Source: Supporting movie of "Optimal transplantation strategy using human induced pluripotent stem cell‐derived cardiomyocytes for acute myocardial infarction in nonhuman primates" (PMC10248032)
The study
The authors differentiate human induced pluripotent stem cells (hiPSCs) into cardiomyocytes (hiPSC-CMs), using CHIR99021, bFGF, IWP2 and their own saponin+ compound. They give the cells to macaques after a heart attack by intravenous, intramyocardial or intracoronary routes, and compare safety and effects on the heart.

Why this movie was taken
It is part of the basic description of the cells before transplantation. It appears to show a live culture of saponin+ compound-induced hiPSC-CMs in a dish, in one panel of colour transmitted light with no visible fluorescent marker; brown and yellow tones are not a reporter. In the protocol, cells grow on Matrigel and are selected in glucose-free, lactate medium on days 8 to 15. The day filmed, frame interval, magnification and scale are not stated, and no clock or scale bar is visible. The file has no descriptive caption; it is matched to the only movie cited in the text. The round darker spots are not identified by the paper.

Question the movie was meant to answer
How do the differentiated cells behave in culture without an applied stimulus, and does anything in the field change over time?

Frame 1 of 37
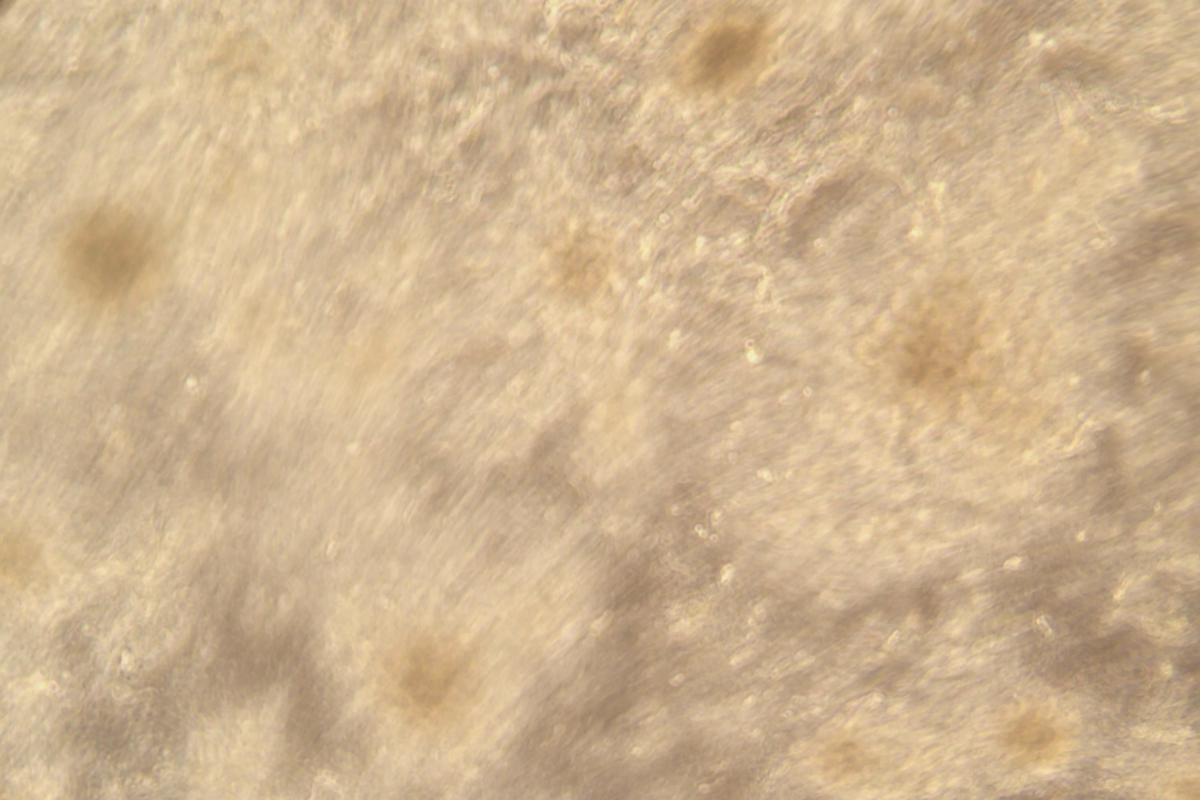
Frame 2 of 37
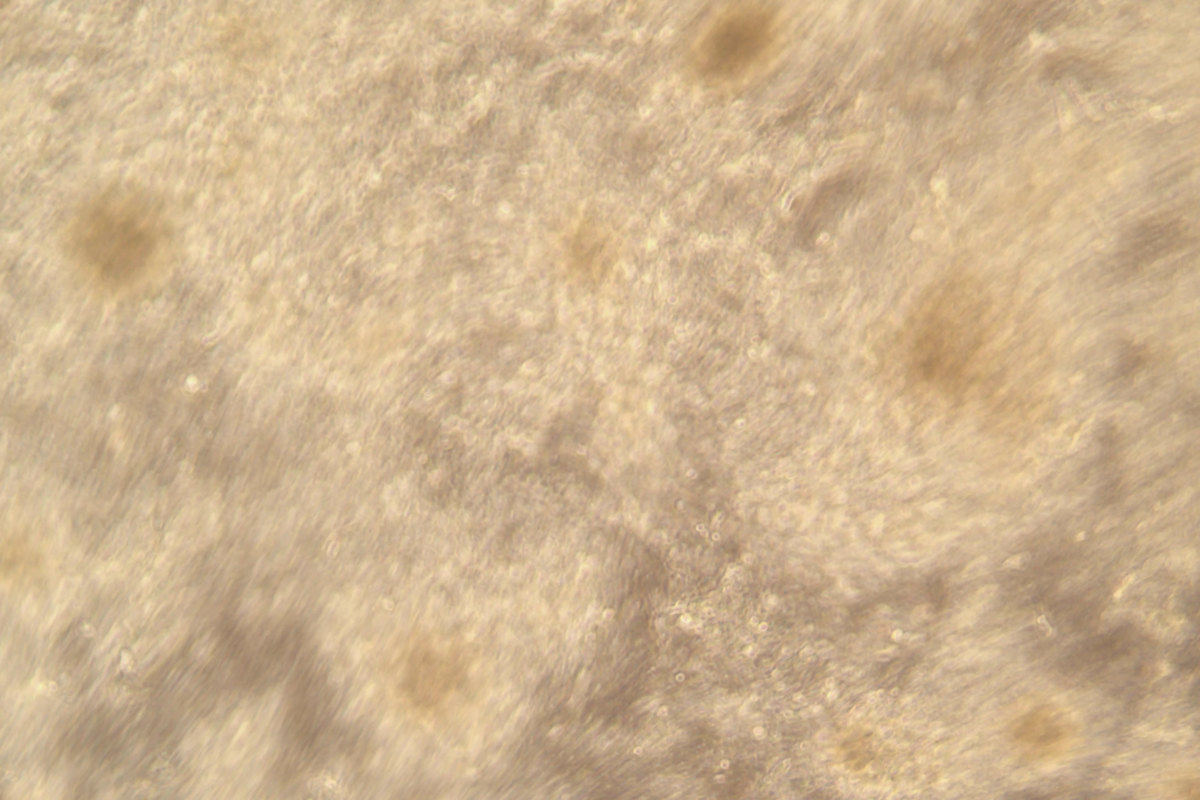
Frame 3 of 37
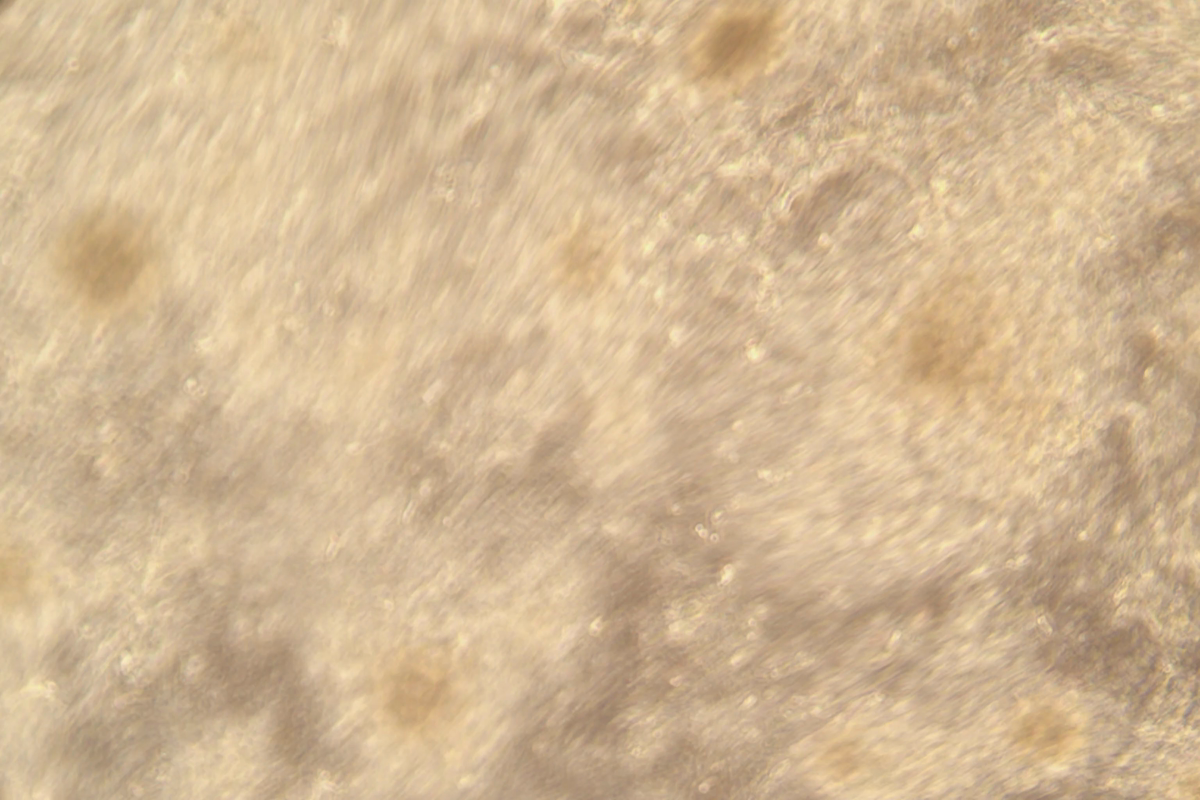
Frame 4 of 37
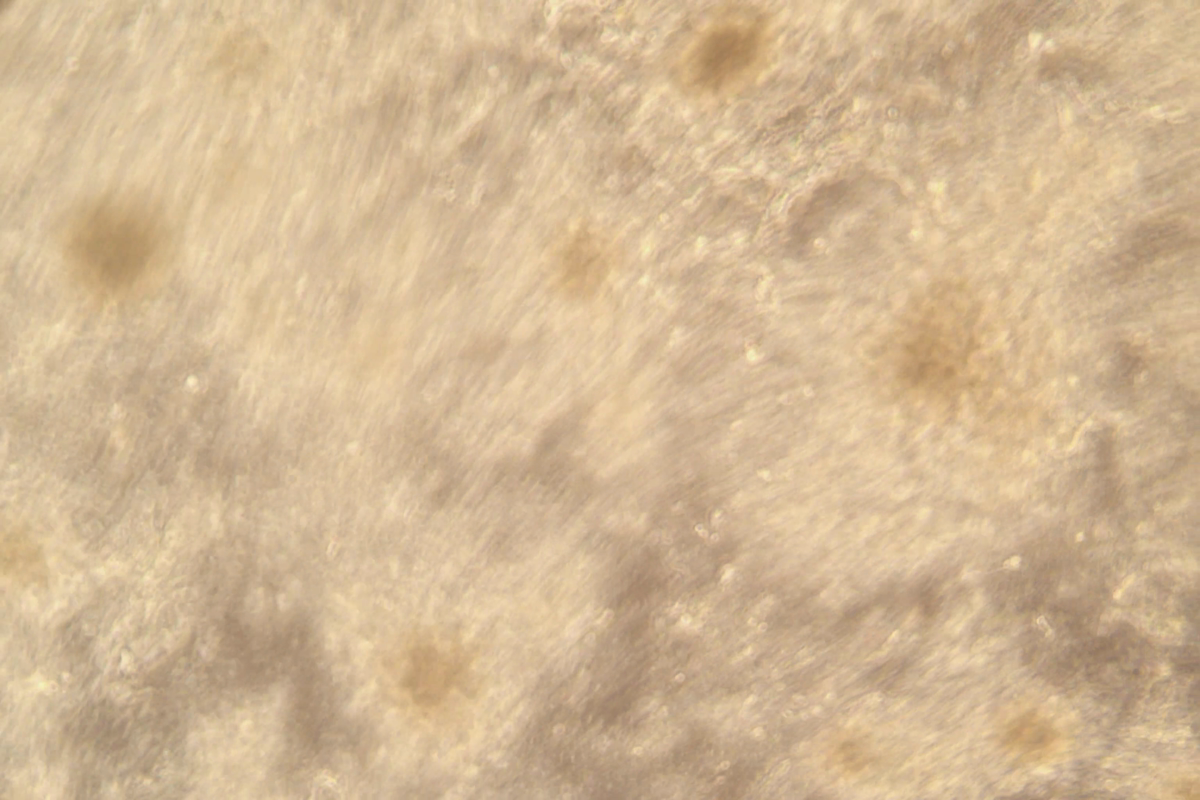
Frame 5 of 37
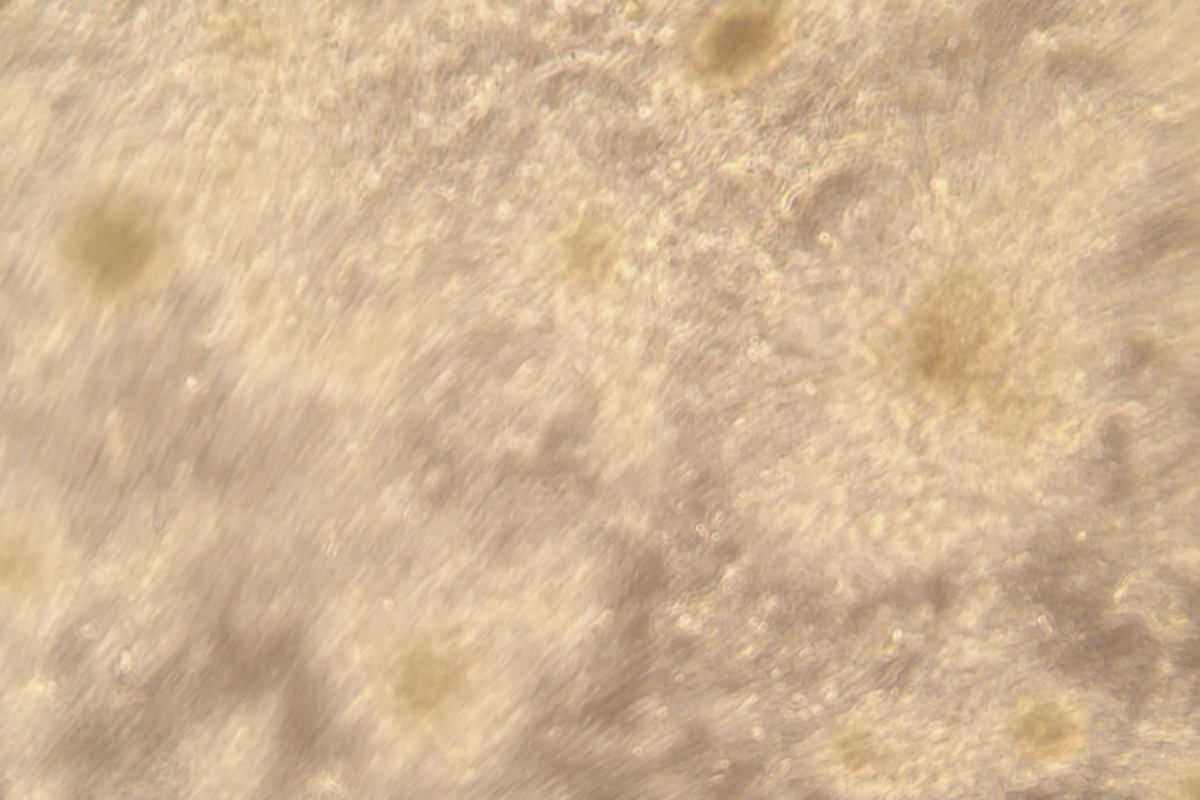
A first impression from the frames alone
The sheet never rests: no sampled frame shows the whole field sharp at once, so a shared diastolic pause seems to be missing. Seen: in each displayed frame at least one large region is streaked along its direction of travel. The lower left is granular in frames 4, 7, 15 and 18, the centre and upper left in 2, 10 and 21, and the upper right in 3, 8, 11, 19 and 22, but never all of them together. From the notes: the beat repeats about every 2.73 frames, so successive frames step through many different phases, and a long common pause should have been caught at least once. Established: slowly and spontaneously beating cardiomyocyte layers commonly hold a relaxed interval between beats. Inference: this sheet either beats fast enough that the next stroke starts before recoil ends, relaxes slowly, or has regions so out of phase that one is always moving. That would be a functional trait of these cells that the paper's background does not mention.

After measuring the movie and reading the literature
Heart cells rest in turn, not together
In this one film of beating stem-cell-derived heart muscle each sampled patch is still once per beat, but the stillness crosses the picture as a wave, so no frame shows the whole field at rest; the blur from a slow shutter means a very short shared rest cannot be excluded.

What cannot be tested comes first. Only a short-exposure film with a known clock could show whether the whole sheet ever rests. There is no such film, and this paper has one movie: one dish, one field.

The first reader saw that no frame is sharp all over. That holds. In 0 of 37 frames are 90% of 35 sampled sites still. The strict test reaches 20 of 35 at best. The loosest reach 30 or 31 of 35, but only by accepting blur as large as the movement itself at several sites. The fit recovered known shifts and blurs in synthetic images.

Sorted by beat phase, one sharp band moves from the lower left corner to the right edge. Each site is still in about 24% of frames, at a phase that varies smoothly over 0.61 of a beat (bootstrap 0.55-0.70). The two halves of the film agree. If sites paused together, about nine frames should have been wholly still through this same shutter; none was. Sites are nevertheless more in phase than random delays would give.

So "never rests" is true of the field as filmed, not of its patches. Of the reader's three options, out-of-phase regions are supported. General loss of diastole is not, and very fast beating is unlikely: the caption gives about 85 beats per minute.

Whether a brief common rest exists is open. A pulse model puts the local pause at 0.30-0.35 beat, too short to overlap across the field. A pause of 0.6 would overlap and be hidden by the shutter. The exposure estimates disagree, and the direct one exceeds the frame interval of the simplest alias. The fitted pulse is also slow to rise and fast to fall, which hints that aliasing reverses time. Some sites show a second low-blur position. I give 0.55-0.6 to a real absence.

A row-wise readout cannot explain gradients along both axes, though it may add to one. Cause, direction, speed and the identity of the pause as relaxation are untested.

The authors already say these cells "beat in sheets and waves", but mention no delay or missing pause there. The nearest paper measures phase delay in label-free contraction waves; re-entrant rings show waves without long rests. What remains new is a measured large delay in one field: a new case of a known kind, of modest interest. It also warns that stillness should be measured patch by patch.

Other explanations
1. Diastole lost everywhere, by fast beating or slow relaxation: about 0.1. Against: sites are still in 24% of frames despite the blur and the stated rate is 85/min. 
2. The shutter alone hides a normal, synchronous pause: about 0.05 as sole cause; as the factor that hides a brief shared pause, about 0.4. Against sole cause: a synchronous sheet would have given about 9 wholly still frames through this same shutter; 0 of 37 seen. 
3. Rolling shutter, shake or compression: about 0.03. Rows alone explain 17% of the delay map, columns alone 75%, a plane 93%. The delay across the width, 0.52 beat, exceeds one frame interval (0.366) in the simplest alias, though not in faster ones; a single-axis readout cannot make both gradients, but could add to one. Curvature is slight (quadratic 96%). Compression differs between frames and adds noise, but would not give a phase-locked moving band. 
4. Source of the wave: re-entry outside the field (about 0.2), or an ordinary focal/plane wave with slow conduction (about 0.8). No rotation centre is seen; not separable here, since scale and time direction are unknown.

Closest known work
Nearest: PMC13586264 (opened in passages). Same: label-free contraction waves in hiPSC-CM sheets, compared by phase delay between regions. Differs: fast calibrated imaging of N=13 networks; their spontaneous plane waves stayed below 19.7 degrees and a rotating example reached 174 degrees. Here 0.61 beat is about 220 degrees, but their threshold depends on geometry, speed and period, so it is not a test of this film. 
PMC7070090 (opened in passages): rings of hiPSC-CMs with re-entrant waves and "no long rest periods" between them, 2.4-3.9 Hz. Differs: ring, calcium imaging, proven re-entry, faster than the stated 85/min. 
PMC10850789 (opened): travelling waves in closed-loop monolayers, 220 against 32 bpm. 
PMC7511828 (opened): excitation and motion spread over hiPSC-CM sheets, 0.19-0.23 m/s when paced, 150 Hz filming. 
PMC7979785 (opened): re-entrant atrial tissue. 
PMC9299844: abstract opening only. 
Left as new: only the measured large pause delay in this one field and the resulting lack of a wholly still frame.

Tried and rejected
Displacement against the median frame hit the 24 px limit and mismatched in places. Gradient anisotropy gave a noisier map. The first grid run printed nothing and wrote only part of its grid. The "no blur" line of a check is invalid (zero range by construction) and was replaced by a check. My first draft said no rate or wave was given by the authors; a check corrected this. My first claim that the wave is clearly curved is dropped: a plane already explains 93%. Probability of a true absence of common rest lowered from 0.65 after weighing checks.

